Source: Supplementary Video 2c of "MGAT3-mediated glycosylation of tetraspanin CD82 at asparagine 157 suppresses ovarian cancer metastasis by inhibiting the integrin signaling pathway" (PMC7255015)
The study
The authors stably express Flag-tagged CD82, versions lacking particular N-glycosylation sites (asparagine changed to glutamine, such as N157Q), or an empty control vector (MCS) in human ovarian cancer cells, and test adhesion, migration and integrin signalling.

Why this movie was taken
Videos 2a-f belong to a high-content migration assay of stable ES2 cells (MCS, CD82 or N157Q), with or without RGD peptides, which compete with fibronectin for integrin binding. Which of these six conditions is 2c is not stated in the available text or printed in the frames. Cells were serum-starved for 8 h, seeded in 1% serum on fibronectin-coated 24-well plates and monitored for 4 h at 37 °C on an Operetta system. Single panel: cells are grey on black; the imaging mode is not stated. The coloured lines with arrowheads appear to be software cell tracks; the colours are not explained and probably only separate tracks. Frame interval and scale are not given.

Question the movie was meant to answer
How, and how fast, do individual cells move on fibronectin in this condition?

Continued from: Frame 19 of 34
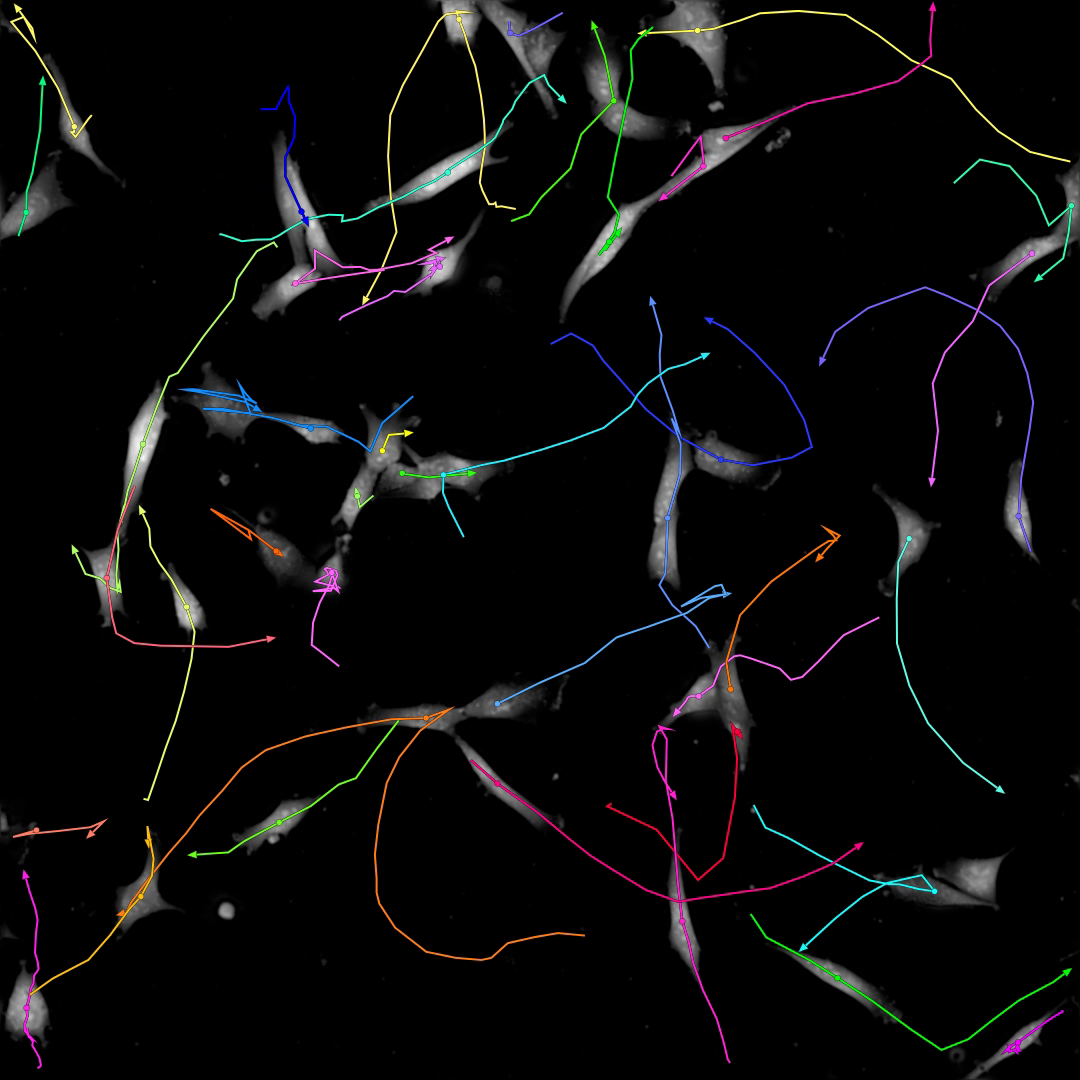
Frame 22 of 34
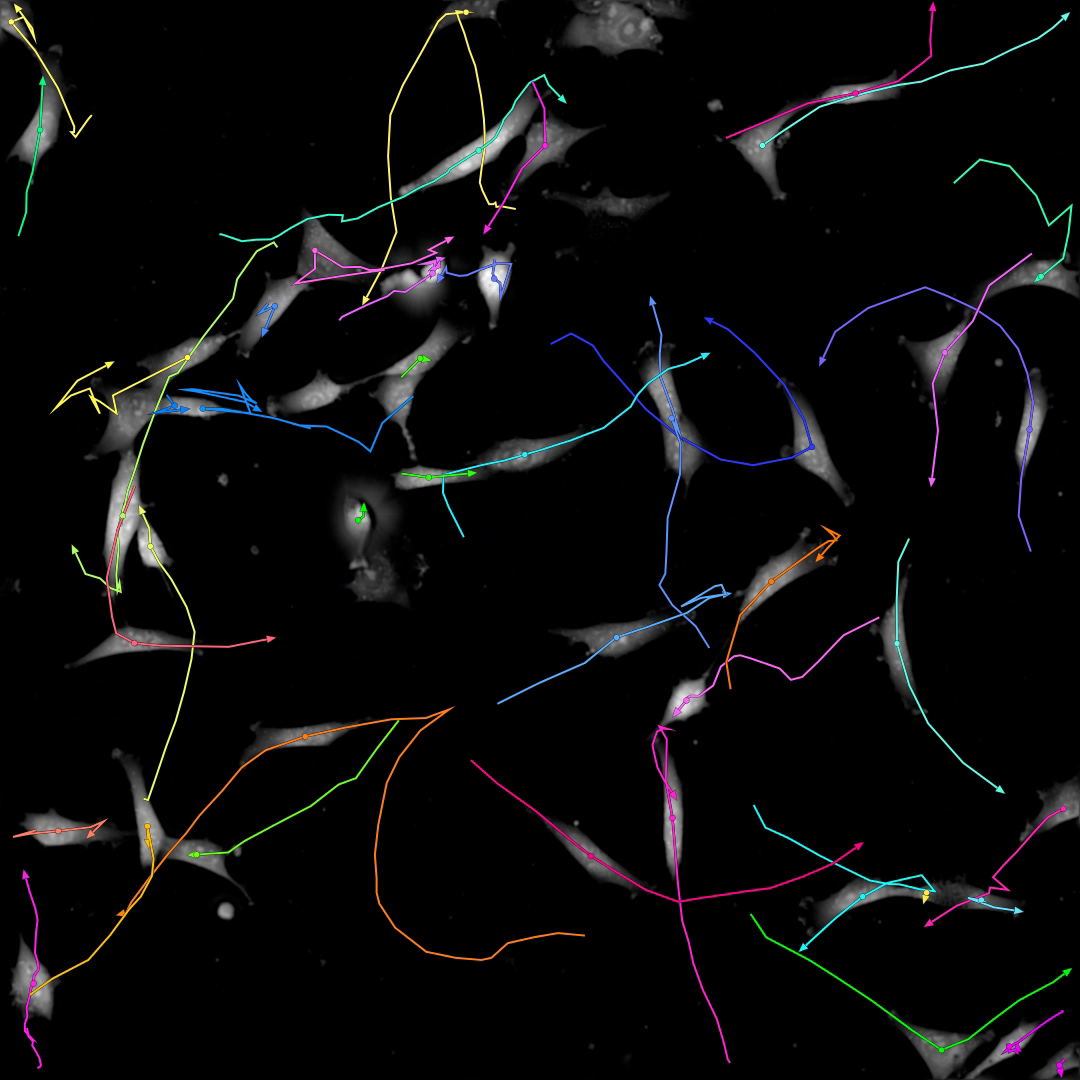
Directed cells keep their axis over these frames: several spindles each advance roughly a body length along smooth paths. Turning instead involves rebuilding polarity. Below the left-hand spindle, a cell broadens into a triangle, then becomes a spindle pointing along its new path; the lower-right spindle also becomes many-cornered where its track bends sharply. Probably the old front loses Rac activity while a new protrusion gains integrin grip.

The centre-left chain breaks up, one member leaving rightward. A thin thread and a beaded strand still link others, probably retraction fibres or residual contacts under tension, so cohesion remains weak.

In the upper centre, a spread cell rounds and two bright bodies then occupy its site, which fits division. Beside it, a round body appears and spreads close to the faint trace noted earlier. That weakens my detachment reading: the same cell may have regrown its adhesions, though a drifting cell could have landed there. Farther right, one of two overlapping long spindles collapses to a bright sphere within a frame while the other stays spread; a frame later the sphere is only a dim outline beside a flat cell. Mitosis and lost grip are both open.

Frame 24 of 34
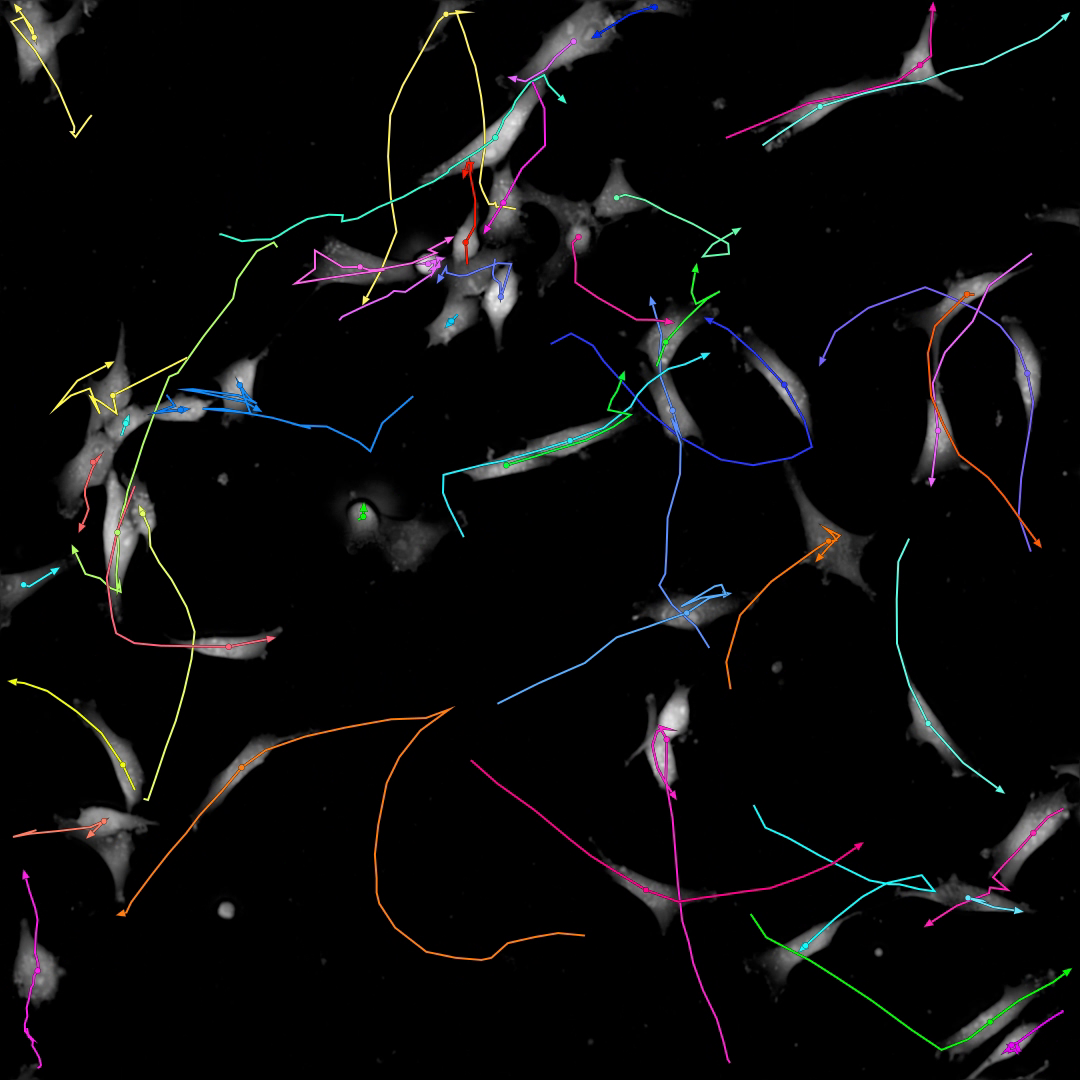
The cells now show how turning is tied to shape. The three-cornered cell at lower right completes its turn, re-forming a spindle aimed along the new leg, and the leader of the upper-right pair broadens into a triangle as it swings upward. The long spindle left of it in the lower centre also gains corners at its bend. Near the centre right, a spindle advances, then becomes many-cornered and nearly stalls. This supports a pause while competing protrusions resolve, probably through Rac and myosin.

At the centre-left, the thread and beaded strand disappear as their cells move to separate groups, so those links were transient. By contrast, one spindle near the centre catches another and follows the same path. Matrix left by the leader could guide it, but coincidence is possible.

In the upper centre, one bright body stays round while a compact neighbour elongates: perhaps unequal daughter re-spreading, though their identities are uncertain. To their right, where the long spindle had collapsed and dimmed, a round body now lies on spread cytoplasm beside a triangular cell, so that site kept living cells. The haloed cell left of centre remains round, so mitosis and weak grip are both still open.

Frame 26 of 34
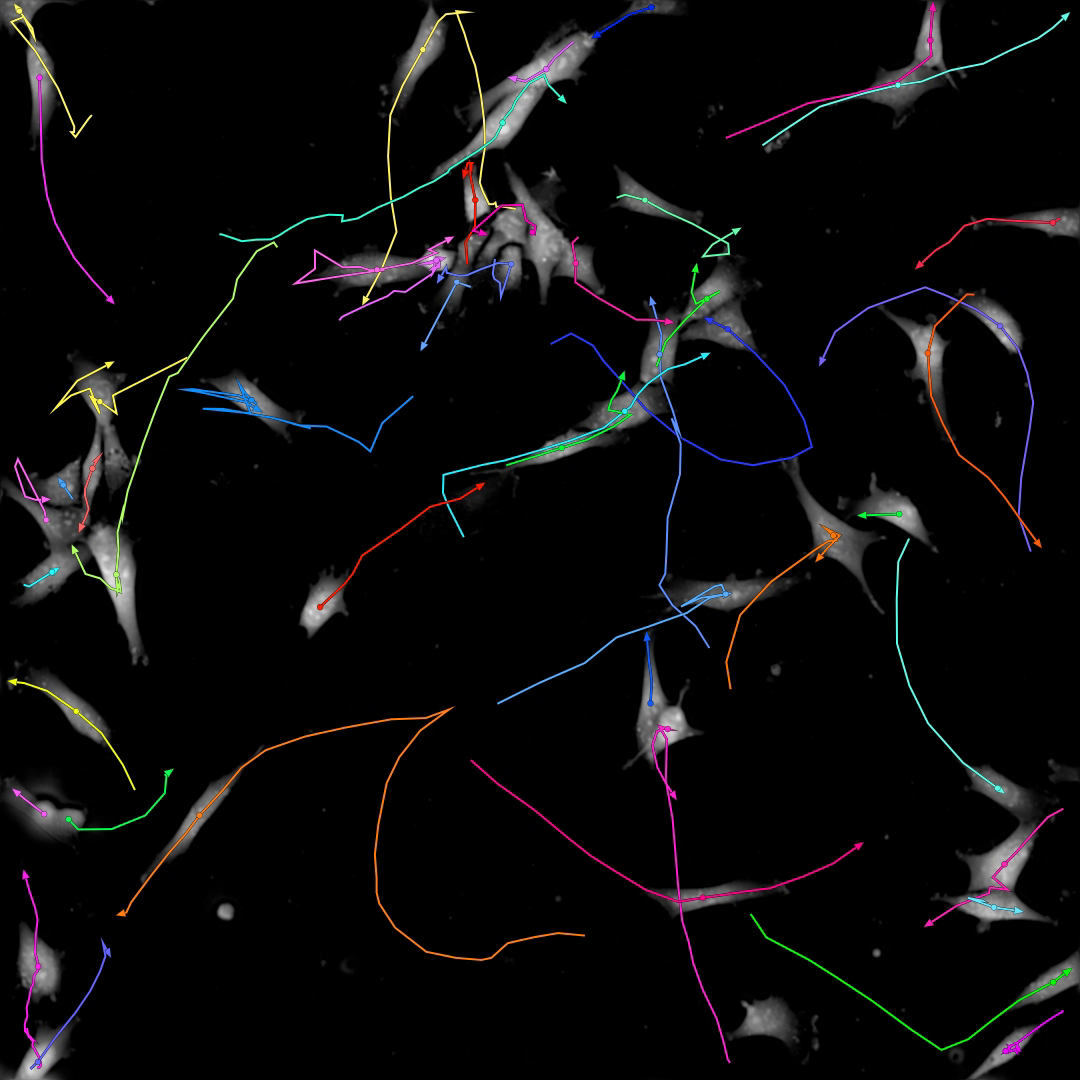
The cells here either re-form their axis or lose grip. In the lower centre, the cornered spindle becomes a triangle, then a thin spindle along its new leg within two frames, so one front has won. At upper right, the leader elongates upward while the follower pulls in its tail and broadens at the same bend, so its rear adhesions release cleanly. Two other right-hand spindles shorten into polygonal shapes but keep shifting, so losing a clear axis does not stop motion at once.

The haloed cell left of centre disappears without clear daughters, and its flat neighbour shrinks and then leaves only a faint trace, favouring lost adhesion over mitosis there. At lower left, a spread cell rounds in one frame, still holding retraction tails, and two touching bodies follow, which fits division. In other epithelial cells, such tails let daughters re-spread into the mother's footprint [PMC7614879]. The bright body in the upper centre is replaced by flat, pointed cells, so it regained grip or divided.

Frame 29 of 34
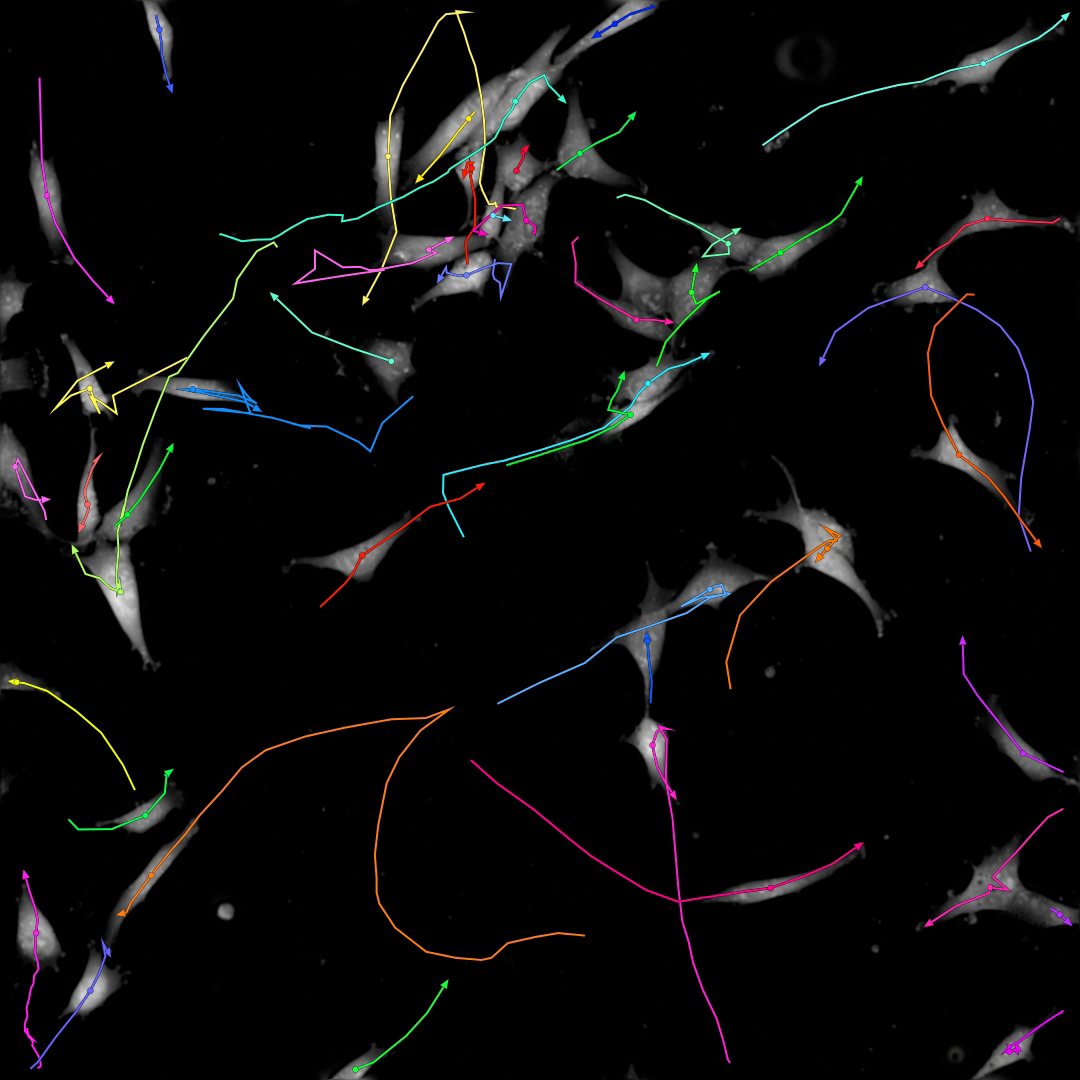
The cells are mainly dispersing while rebuilding polarity. Two members leave the upper-centre cluster on opposite sides and stay many-cornered outside it, whereas a spindle from its right side crawls into another group just as one of that group's cells elongates and leaves. Contacts therefore turn over without stopping migration. Left of centre, a compact cell becomes three-cornered, then advances with a long tail, probably as one integrin-gripping front outcompetes the others. Near the centre right, a cornered cell crawls onto the stalled many-pointed one until the two overlap, so contact does not repel it either.

Following is not obligatory: at upper right the leader exits upward, but the follower broadens, then re-elongates rightward, weakening matrix guidance as an explanation. The central follower instead draws in its rear and slides alongside its slowed leader.

The two bodies at lower left lengthen and separate, strengthening the division reading. The faint trace near the centre becomes a blurred patch and then clears, while a defocused ring appears over bare substrate at upper right; both fit loose cells above the focal plane, supporting detachment and drift.

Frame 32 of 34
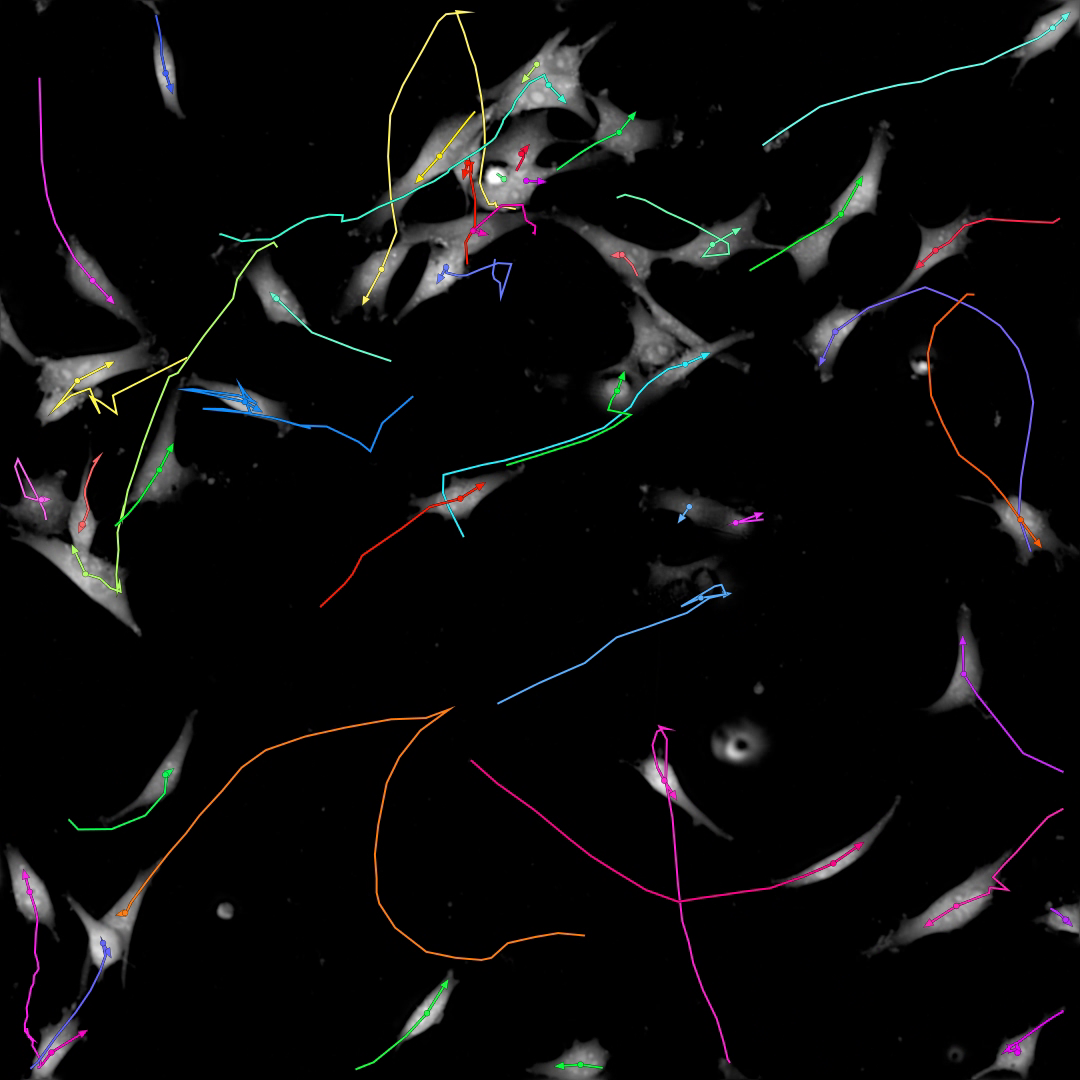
Polarised cells are now completing turns while others lose their shape. On the right, one spindle becomes a triangle and then points up its new leg, and a polygonal cell narrows into a spindle aimed down and left. This again suggests that one integrin-gripping front wins and myosin draws in the rest. Left of the upper-centre cluster, the departing cell pushes a thin beaded crescent ahead of it, probably the ruffled rim of a lamella too thin to show.

Near the centre right, the two overlapping cells separate: one stays flat while the other contracts to a bright end and then a round, haloed body. That body then dims away beside the flat cell. In the pair below, one cell also rounds and the site becomes ragged and dim, with a rounded outline still showing. Earlier rounded cells dimmed in this way before re-spreading as two, so division is likely as an alternative to detachment. A defocused ring farther down and a small bright body shifting over bare substrate at far right do fit loose, drifting cells.

The central follower rounds while its leader moves on, so their shared path did not ensure continued travel. Another cell rounds in the upper-centre cluster; mitosis and lost grip remain open. At lower left, a cell that climbed in from the lower edge meets a descending spindle and becomes many-cornered in contact, possibly a local contact response.

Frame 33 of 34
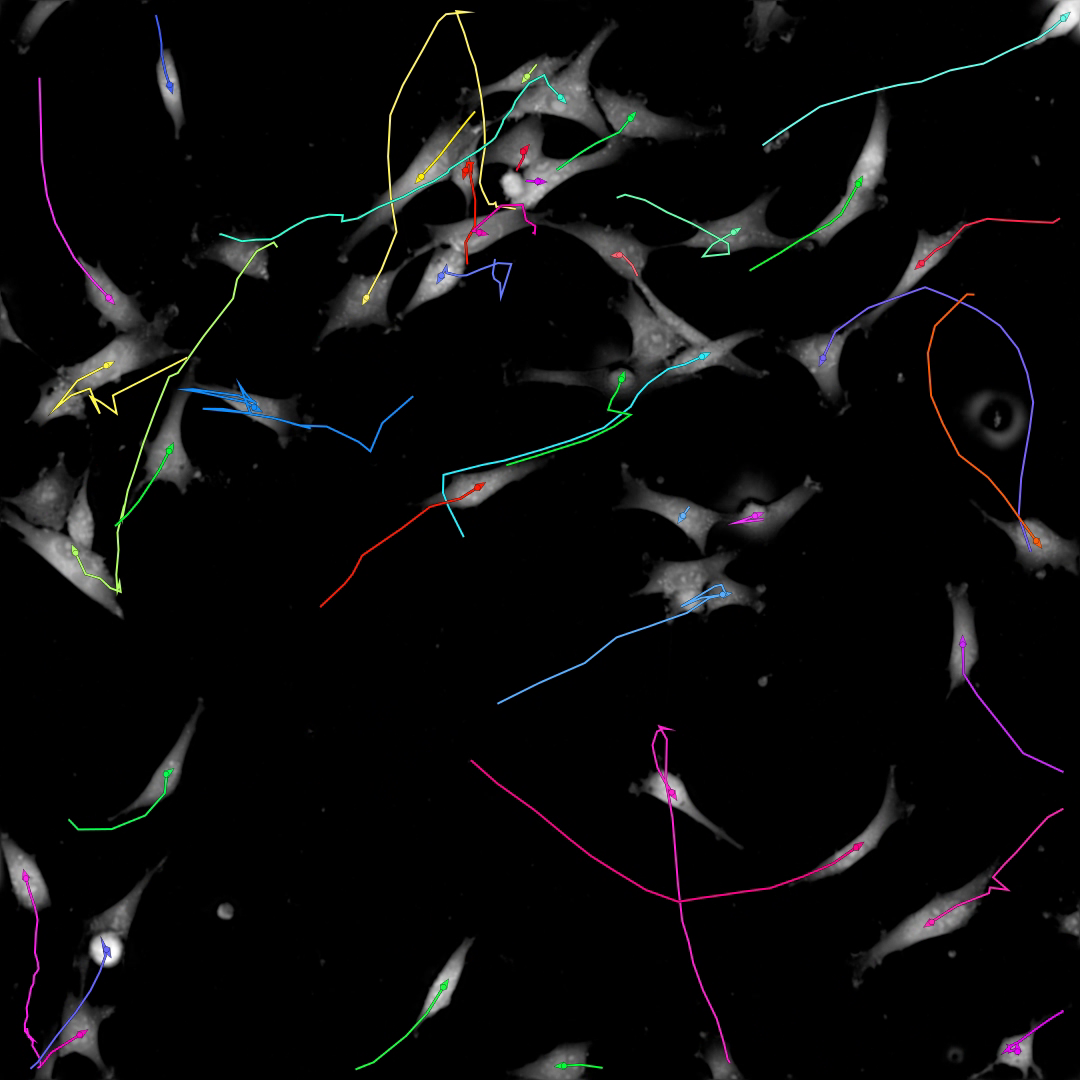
The cells are regaining spread area at sites that looked nearly empty. Near the centre right, two pointed cells now occupy the place of the dim, flat one, the right-hand one with a round, haloed centre, and the ragged patch below has become broad, many-cornered cytoplasm with a bright, compact part. These dim bodies were therefore probably living cells rebuilding integrin grip, and the detached ring seen earlier need not have come from here. Division, re-spreading of the rounded cell or an arrival could each account for the right-hand cell.

The central follower keeps a rounded body but now has a long, flat process trailing left, so it may be re-spreading, unless another cell lies beneath it.

Rounding continues elsewhere. At lower left, the cell in contact with the descending spindle becomes a bright sphere within one frame, keeping thin tails, and the former follower at upper right, now alone, compacts as it reaches the field corner; mitosis or lost grip could explain either.

Other cells keep crawling, while two at left and upper centre turn from spindles to many-cornered shapes, probably as fronts compete. One defocused ring is gone and another appears at right, again fitting drift.

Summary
ES2 cells crawl by gripping fibronectin at the front and retracting the rear. In other work, this depends on α5β1 integrin–FAK/Src signalling, with Rac driving protrusion and myosin contraction; none of these is labelled here. Times are frame numbers, because the interval is unknown; the last frame repeats frame 33.

At frame 1 the cells are sparse, some spindle-shaped and others round. By frames 5–12 round cells have spread or polarised, and many rounded cells show two touching bodies a frame or two later, fitting cytokinesis. Spindles keep crawling, while the upper-centre cluster gathers by frame 14 and partly disperses by frame 16. The clearest division is in the lower centre: rounding at frame 16, two bodies at frame 17, two spread cells drawing apart by frame 19. During frames 19–26 cells often turn by becoming triangular before narrowing into a spindle along a new axis. Rounding leads to paired daughters, re-spreading or disappearance, and some dim, seemingly lost cells spread again (frames 13 and 33), so neither roundness nor faintness reveals fate. By frame 33 the cells cover about 13% of the field, against 7% at the start.

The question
This movie answers it partly. The cells move individually and very unevenly. Persistent spindles, about 110 pixels long, cover roughly 30–40 pixels, or 0.25–0.4 body lengths, per frame: one starting in the lower centre makes a wide loop through frames 1, 12, 19 and 26. Others barely advance, such as the round cell left of centre at frame 12, or reverse, as one lower-centre cell does between frames 26 and 33. Contact slows or redirects some cells without generally stopping them.

Absolute speed cannot be obtained without scale and interval, and tracks break at rounding or crossing. The sister clips differ by eye: long sweeping tracks are common in 2a and here, whereas 2b, 2d, 2e and 2f hold more compact cells with short, tangled tracks. Because no clip's condition is stated, no effect of CD82, N157Q or RGD can be assigned.

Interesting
First, cell number rises from roughly 33 to about 50, with many division-like pairs. Division clearly contributes; immigration and late attachment may too. So many divisions, most running from rounding to two bodies within one to three frames, would be surprising if all 33 distinct frames spanned only 4 h (about 7.5 min each). The real interval may be longer, but that is a guess. Recovering timestamps and imaging a nuclear or histone marker would settle both.

Second, turning often passes through a many-cornered, slow stage (frames 22–26 and 29–32). Competing fronts may have to resolve before travel resumes. I am fairly sure of the shape sequence, but the mechanism is a guess. Rac and myosin reporters, with Rac or ROCK inhibition, could test it.

Third, a few cells follow another's path (frames 19, 24 and 26), sometimes leaving it later. Deposited matrix, membrane remnants or contact could guide them; confidence is low because coincidence remains possible. Comparing follower paths with randomised tracks, and imaging labelled fibronectin and membrane, would test this.

